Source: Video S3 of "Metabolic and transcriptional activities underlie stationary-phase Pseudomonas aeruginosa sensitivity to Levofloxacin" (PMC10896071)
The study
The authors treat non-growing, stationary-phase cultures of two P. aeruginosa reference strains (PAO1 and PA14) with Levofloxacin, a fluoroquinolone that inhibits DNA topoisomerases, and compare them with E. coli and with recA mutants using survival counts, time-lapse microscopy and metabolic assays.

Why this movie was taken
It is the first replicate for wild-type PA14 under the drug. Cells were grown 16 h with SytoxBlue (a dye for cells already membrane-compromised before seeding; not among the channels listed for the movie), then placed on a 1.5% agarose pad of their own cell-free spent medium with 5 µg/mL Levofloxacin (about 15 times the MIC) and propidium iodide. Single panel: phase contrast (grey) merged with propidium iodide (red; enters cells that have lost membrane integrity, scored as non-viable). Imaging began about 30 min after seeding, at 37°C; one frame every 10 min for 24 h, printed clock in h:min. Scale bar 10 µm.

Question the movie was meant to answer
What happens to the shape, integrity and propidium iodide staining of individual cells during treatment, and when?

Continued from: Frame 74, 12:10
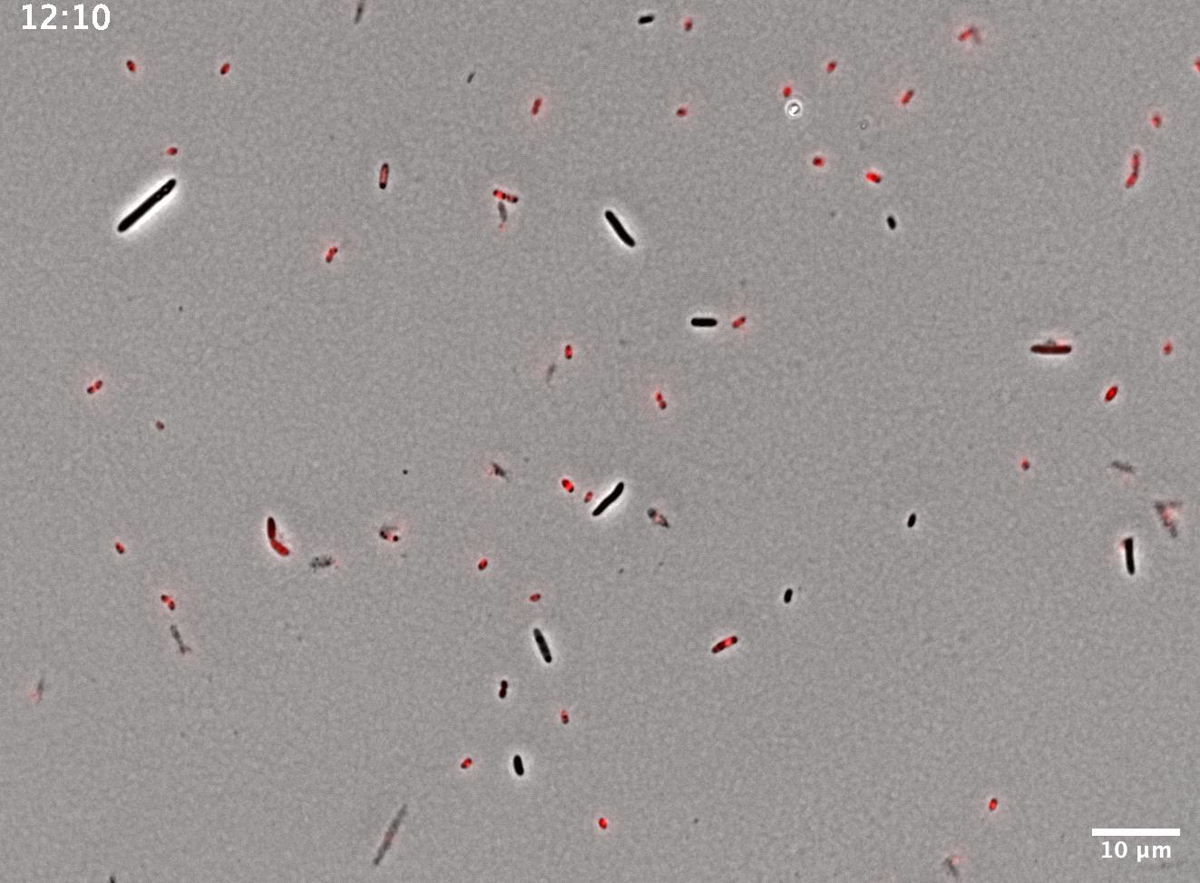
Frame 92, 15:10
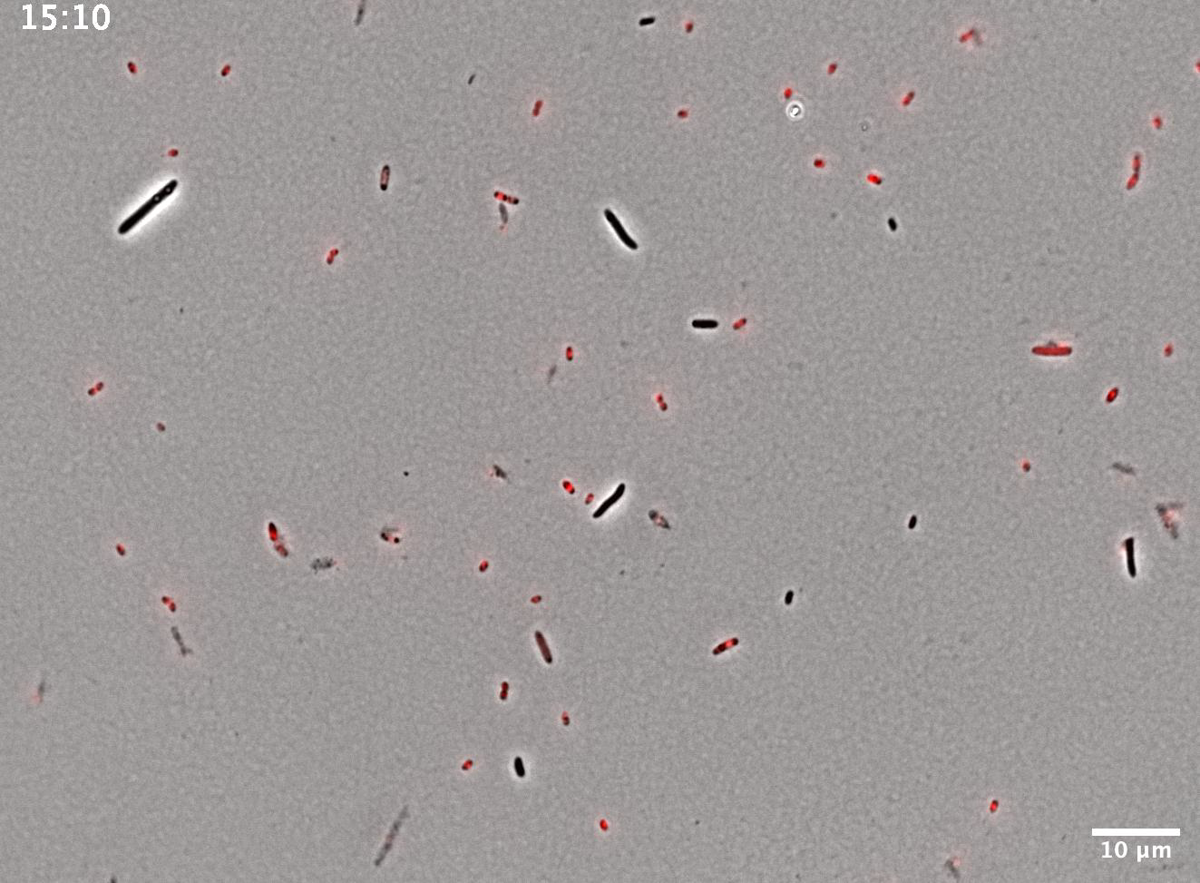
The population is settling into slow envelope failure. I see no new burst ghosts over these three hours. Elongation has slowed but not ended: the long rod above the centre grows from 5.1 to 5.7 µm, and the daughter whose sibling burst at 01:20 from 4.2 to 4.6 µm, while the longest cell (8.8 µm) and the bent central rod (5.1 µm) hardly change. Growth-linked wall failure has probably waned as reserves ran down or the cells most prone to lysis were lost.

Membranes still give way. A mid-length rod below the centre turns paler by 14:10, then clearly takes up propidium iodide by 14:40–15:10 with its outline intact, so cytoplasm probably leaks out as dye slowly gains access to nucleic acid. Both halves of a small, static constricted pair stain gradually from about 12:40, either through a still-open septum or by failing together. This again shows that low activity delays death rather than preventing it.

In the stained V-shaped pair, propidium iodide gathers into a focus in one arm while the other thins, suggesting nucleoid condensation and continuing decay after death. The longest cell stays unstained; its two round refractile spots become more obvious and move apart, one toward mid-cell, which fits growing inclusions or vacuoles better than damage at a fixed site. Several tiny rods still exclude the dye.

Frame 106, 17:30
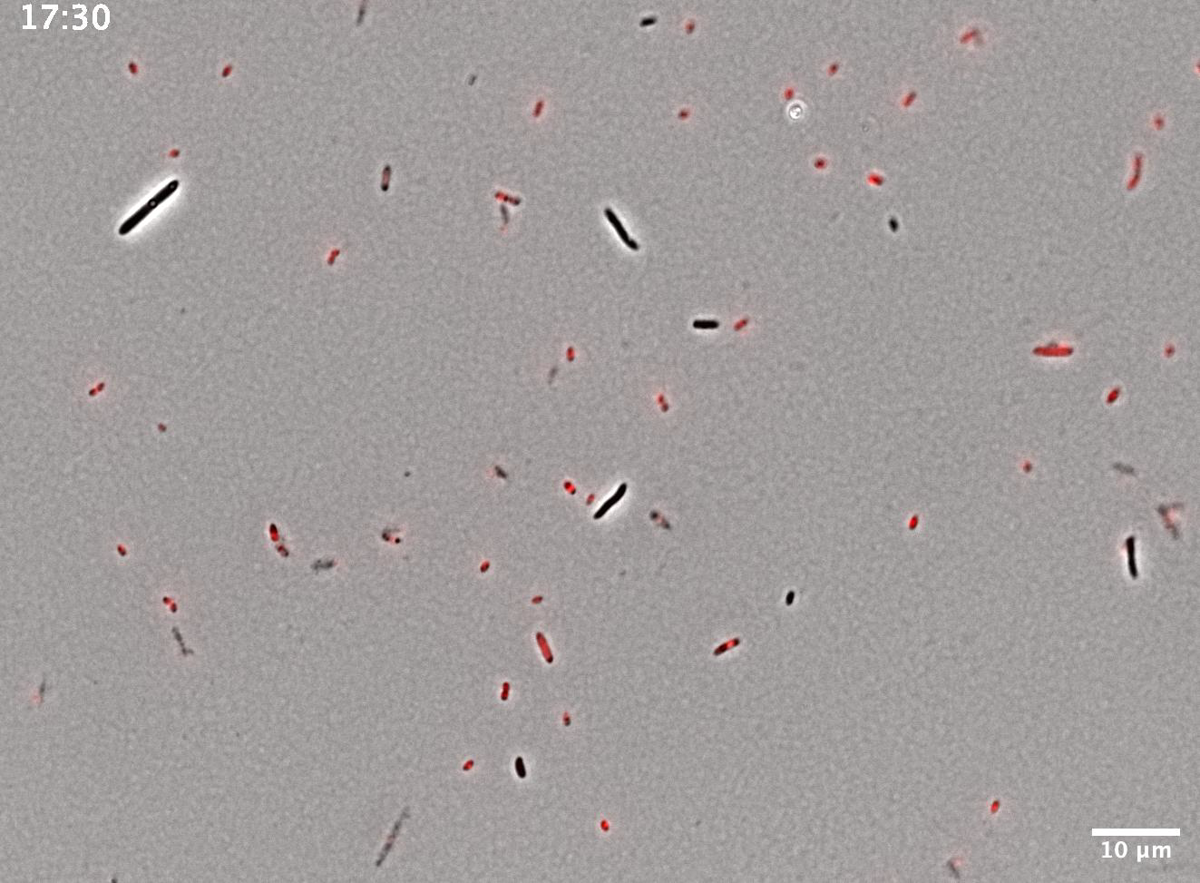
The population is nearly static: no cell bursts, the dense long cells lengthen only slightly, and the remaining deaths are membrane failures. One of the tiny, quiet rods, still dark and unstained at 17:10, is brightly propidium iodide-positive at 17:30 with its outline intact. Its barrier therefore failed within about 20 minutes after some 17 hours of exclusion, another case of low activity delaying death without preventing it. Levofloxacin damage or exhausted energy for envelope maintenance could each explain this.

The mid-length rod that began leaking at 14:10 stains progressively more strongly and keeps its shape, suggesting a slowly enlarging breach or growing dye access to its nucleic acids.

Two survivors change shape. The daughter whose sibling burst at 01:20, now about 4.8 µm, still lengthens slowly and has a shallow waist near mid-cell, perhaps an early septum. The long rod above the centre develops a one-sided indentation near one end by 17:00–17:30 while staying dark, like the notch that the bent central rod opened and closed between about 05:00 and 08:10.

The longest cell, 8.9 µm, stays unstained; its two round spots now lie near mid-cell and near one pole, as expected if they are inclusions or vacuoles that move. A few other dark rods also persist, but excluding the dye does not show that they could regrow.

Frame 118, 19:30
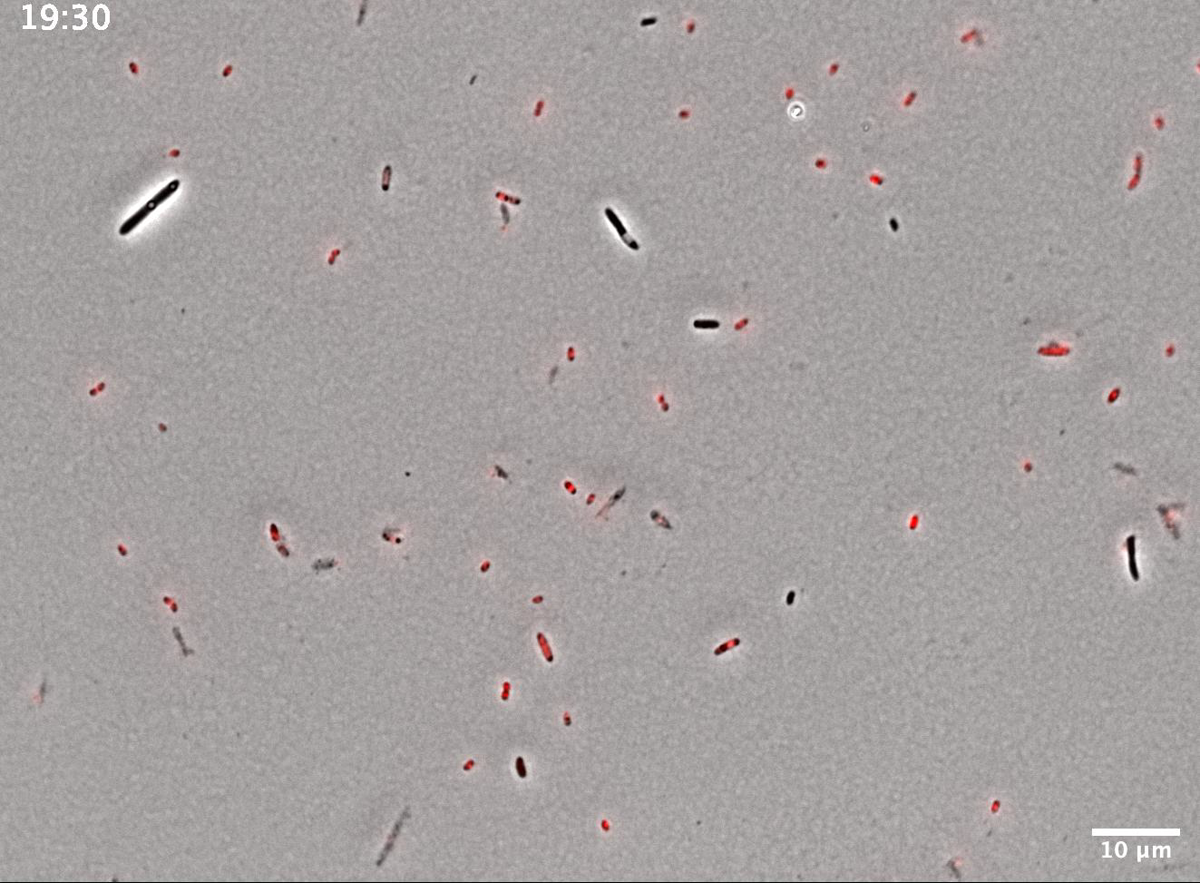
Explosive lysis is still possible after almost 18 hours. The dense, bent rod near the centre, which had arrested, notched, recovered and regrown to 5.4 µm, loses its body between 17:30 and 17:40. Propidium iodide fills its frayed outline until 17:50, and most of that staining is gone by 18:00, probably as exposed DNA disperses or degrades, while a dark remnant stays at one end. Recovery from an early arrest therefore did not protect it, and long cells that have nearly stopped growing can retain enough turgor and wall weakness to lyse. Accumulated envelope damage or late pyocin-linked lysis could explain it.

The kinked long rod above it turns its indentation into a pale gap, opening from 17:40 and clear by 18:30, that separates a dense polar cap from the main body along one side. It still excludes dye, so its cytoplasm has probably retracted behind an intact membrane. The bent rod closed a milder notch earlier, so this need not announce collapse.

The daughter whose sibling burst at 01:20 keeps growing, from 4.8 to about 5.2 µm, with a deepening waist. Decay continues too: one stained rod shortens abruptly by 18:30, and a short, broad rod below the centre, which had nearly doubled in length by 09:10, begins to stain faintly. The longest cell and several tiny rods still exclude dye.

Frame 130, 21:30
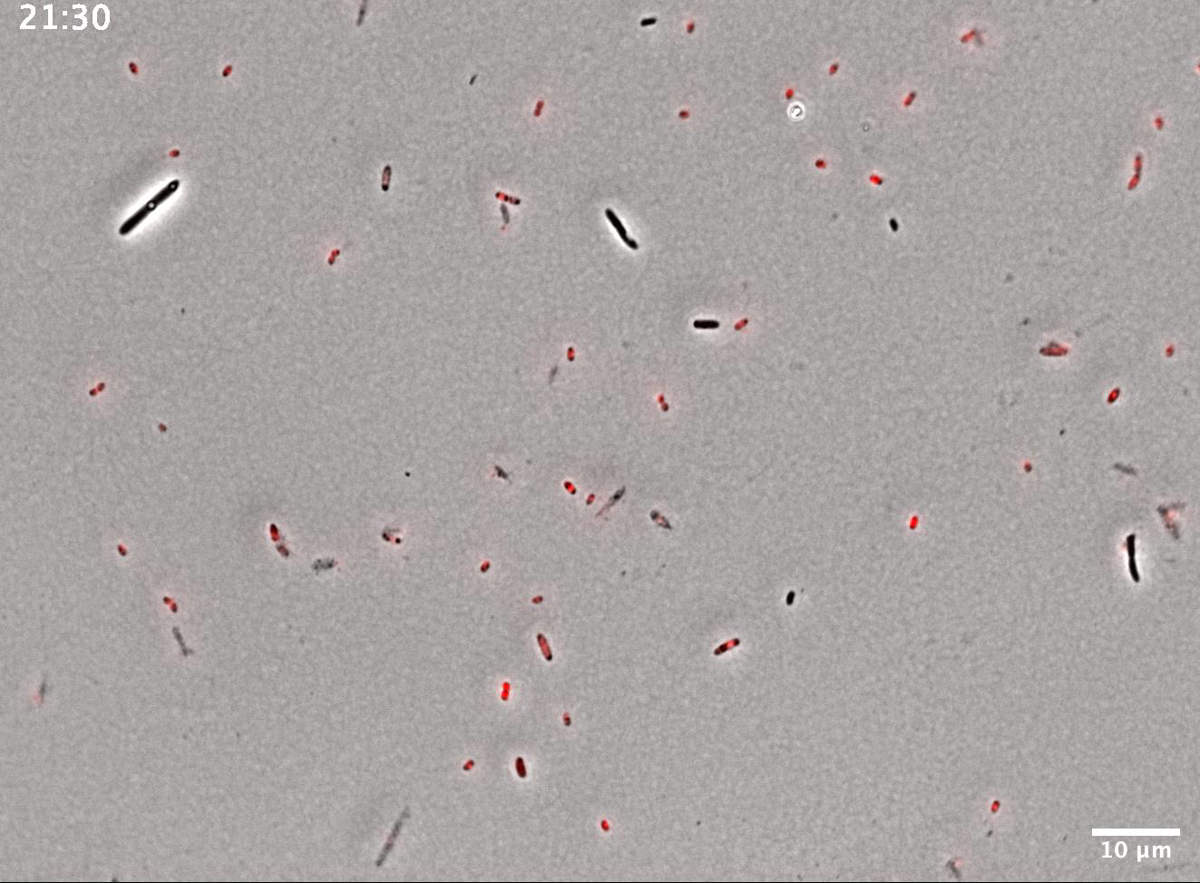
The kinked long rod above the centre restores a continuous cytoplasm. The pale gap behind its dense polar cap is still wide at 20:30 and gone by about 21:00, leaving a dense body with a one-sided indentation where the gap was, and it never takes up propidium iodide. The inner membrane has therefore probably stayed sealed, and the retracted cytoplasm re-expanded against the wall, perhaps after an osmotic or ion imbalance eased. Closure within about 30 minutes suggests a cell that can still adjust its turgor, not one passively decaying.

Another dense long rod, near a frayed ghost at the field's edge, is still growing: it lengthens from about 5.2 to 5.5 µm while its mid-cell waist deepens. It is the daughter whose sibling burst at 01:20. Elongation together with a central constriction fits slow septation better than local wall weakening, so this cell may be preparing to divide after almost a day in Levofloxacin.

No cell bursts. Already stained cells keep deteriorating: a constricted pair and a short, broad rod stain more strongly, suggesting widening dye access to DNA, while one large stained cell loses bulk and signal around 20:30, probably as its contents disperse. The longest cell, near 9 µm, and several tiny rods still exclude dye.

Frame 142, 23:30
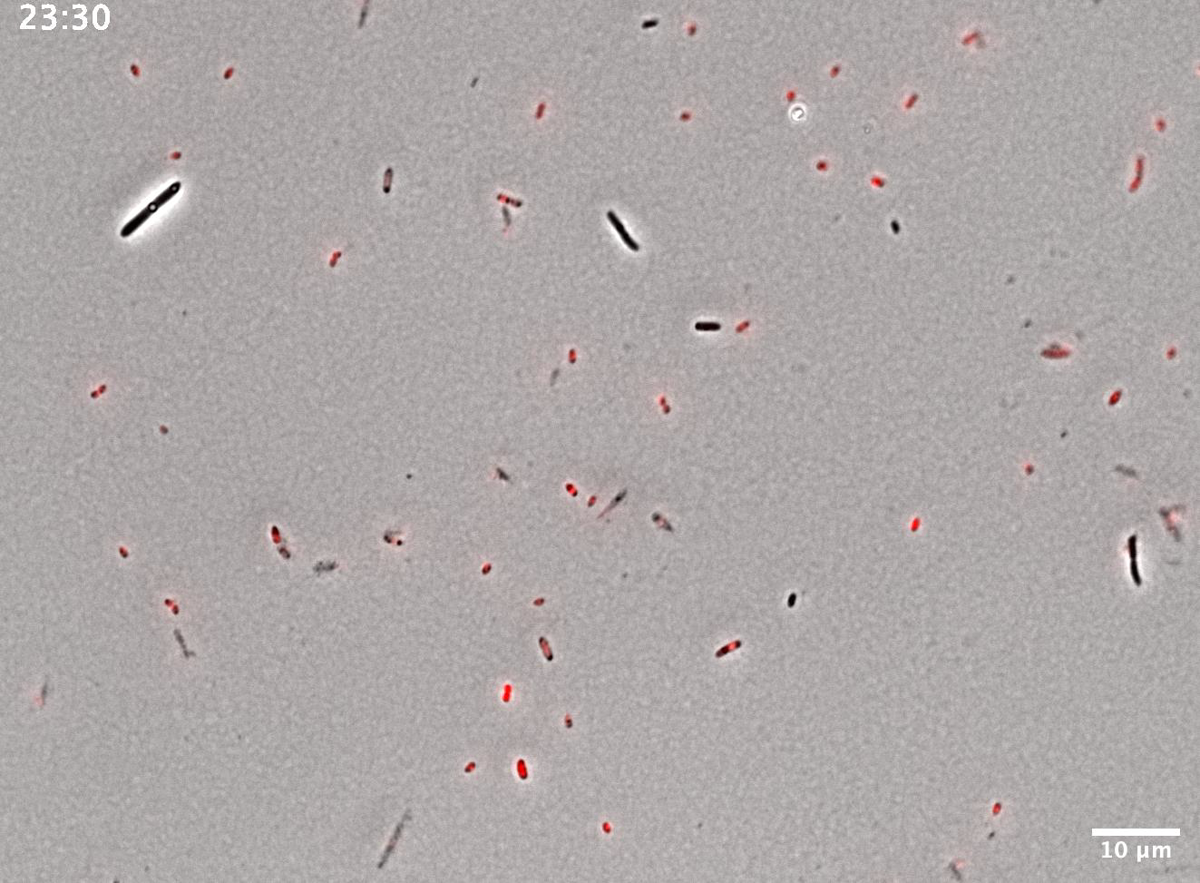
One survivor still grows and constricts while the rest of the population is almost arrested. The notched long rod near the field's edge lengthens from about 5.5 to 5.8 µm, and its mid-cell waist narrows until a faint pale gap separates two dense halves. Steady elongation with a central, deepening constriction makes late septation the likelier reading, although complete separation is not visible. Its envelope synthesis has continued, slowly, since its sibling burst at 01:20.

No cell bursts, and the other dense, dye-excluding cells neither clearly elongate nor divide. The kinked long rod above the centre continues to recover its shape. Its residual indentation smooths out by about 22:30, leaving an evenly dense, gently curved rod. That indentation was therefore probably incomplete re-expansion of the cytoplasm or relaxing local distortion, not a septum.

The short, broad rod below the centre steadily gains propidium iodide while keeping its outline, so dye access to its nucleic acids is still widening. The 3 µm rod beside a stained cell gains a very faint signal, possibly the start of a leak. The longest cell stays near 9 µm with its round spots little changed, and three small rods remain essentially unstained. After almost 24 hours they retain a membrane barrier, but only drug removal and regrowth would show viability.

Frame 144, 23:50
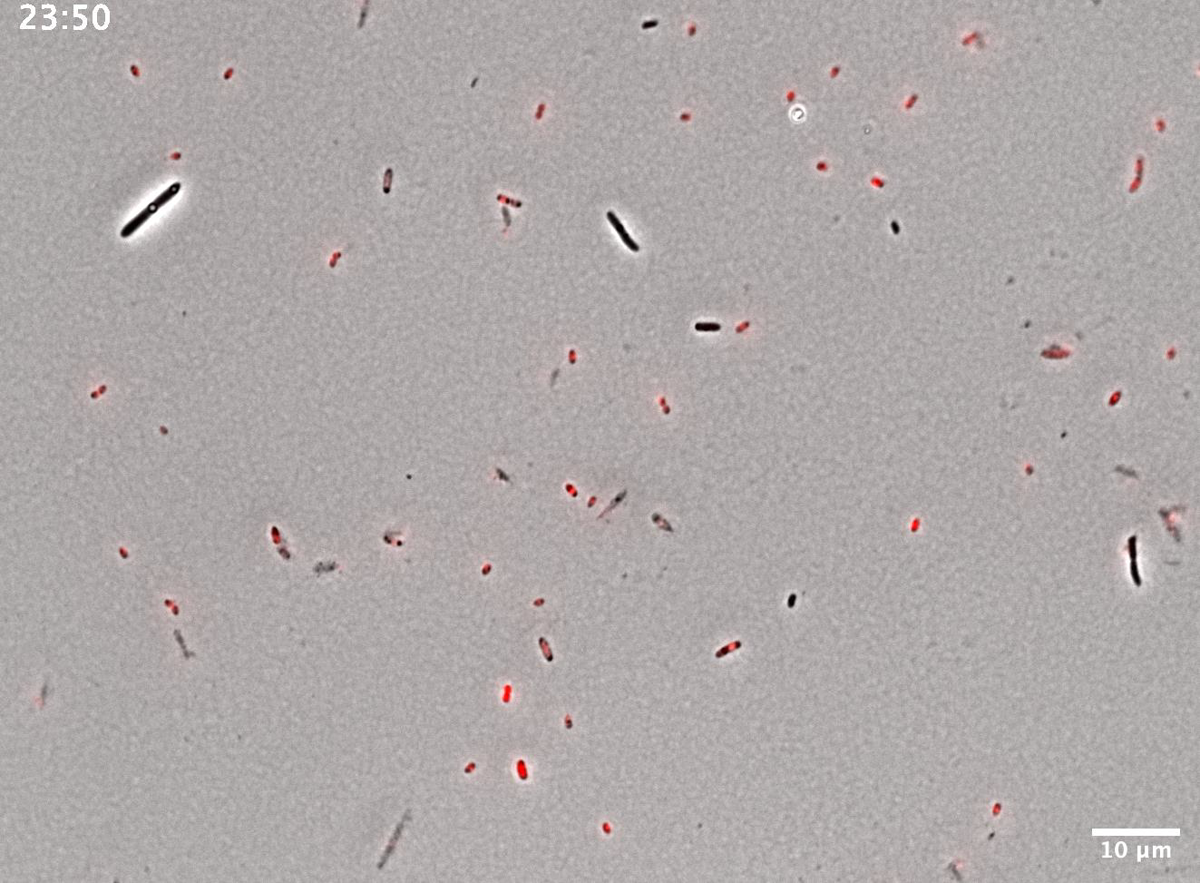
The system has not visibly changed over these last 20 minutes: no cell bursts, elongates, divides or newly takes up propidium iodide. The kinked long rod keeps its restored, evenly dense body. The constricting rod near the field's edge keeps its deep waist; at its recent pace of under 0.2 µm per hour, no change would show over 20 minutes.

About seven dark cells still largely exclude the dye after almost 24 hours: four long or mid-length rods, including the 9 µm cell, and three small ones. The 3 µm rod carries a very faint signal and may be starting to leak. Survivors thus include cells that grew in the drug, while many small cells have stained. That weakens my idea that low activity protects: it probably favours quiet leakage over bursting more than it favours survival. Levofloxacin has left most cells as stained rods or ghosts, with envelope failure spread over hours, probably reflecting differences in damage and physiology between cells. Whether the intact remainder are persisters or already unable to regrow is not shown.

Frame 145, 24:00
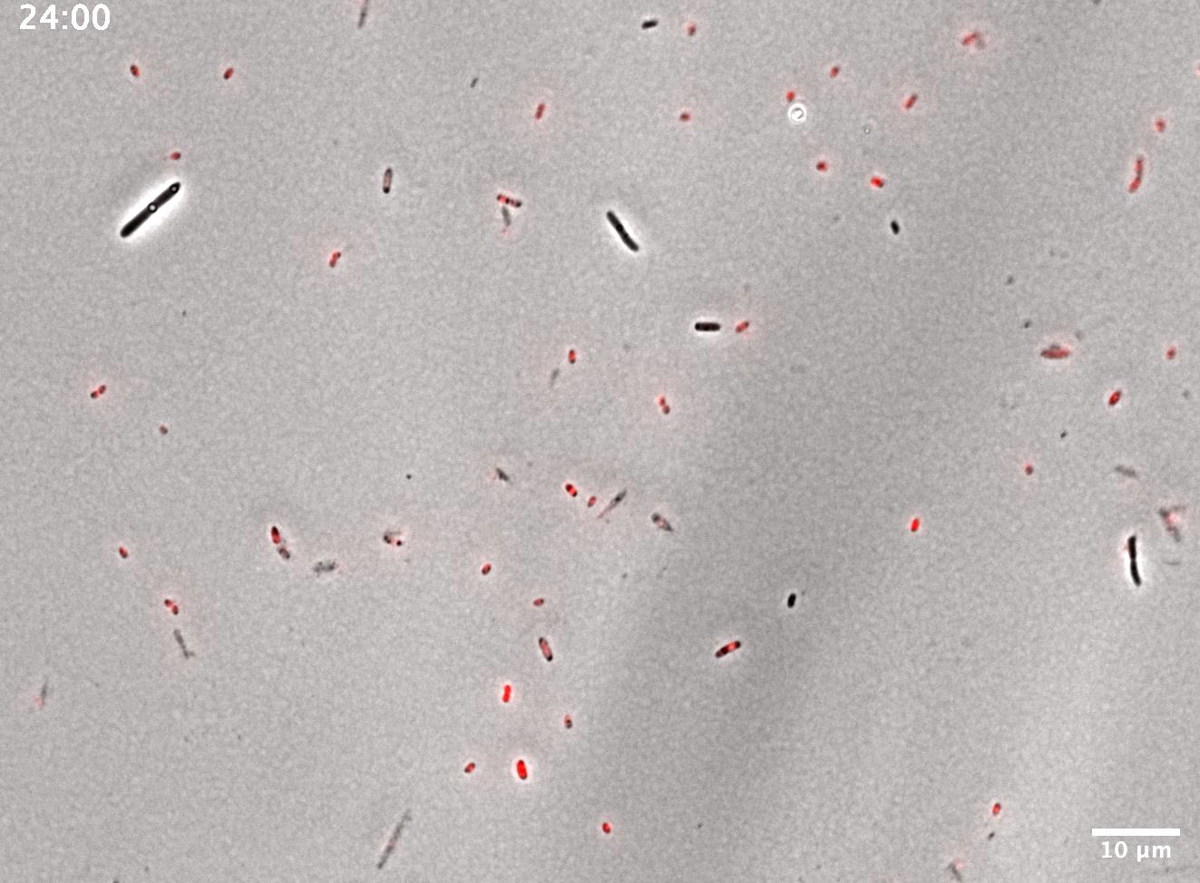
The bacteria did not visibly change in this last 10 minutes: no cell bursts, lengthens, divides or newly takes up propidium iodide. The broad dark band is uneven illumination or focus, since the cells inside it keep their density and staining, so it is not leakage or death.

The same seven or so dense cells still keep a membrane barrier. The 9 µm cell retains its round spots, and the constricting rod holds its deep waist. The trace of dye along that rod's flank is the remnant of its own sibling, which burst at 01:20; the survivor has grown past it for more than 22 hours without staining.

The movie therefore ends with most cells as stained rods or ghosts. Deaths were spread over the day, by quiet membrane failure or by lysis, the latter mostly in cells that had grown in the drug. That mixture fits cell-to-cell differences in Levofloxacin damage and residual activity, but without an untreated control here, starvation's share cannot be separated.

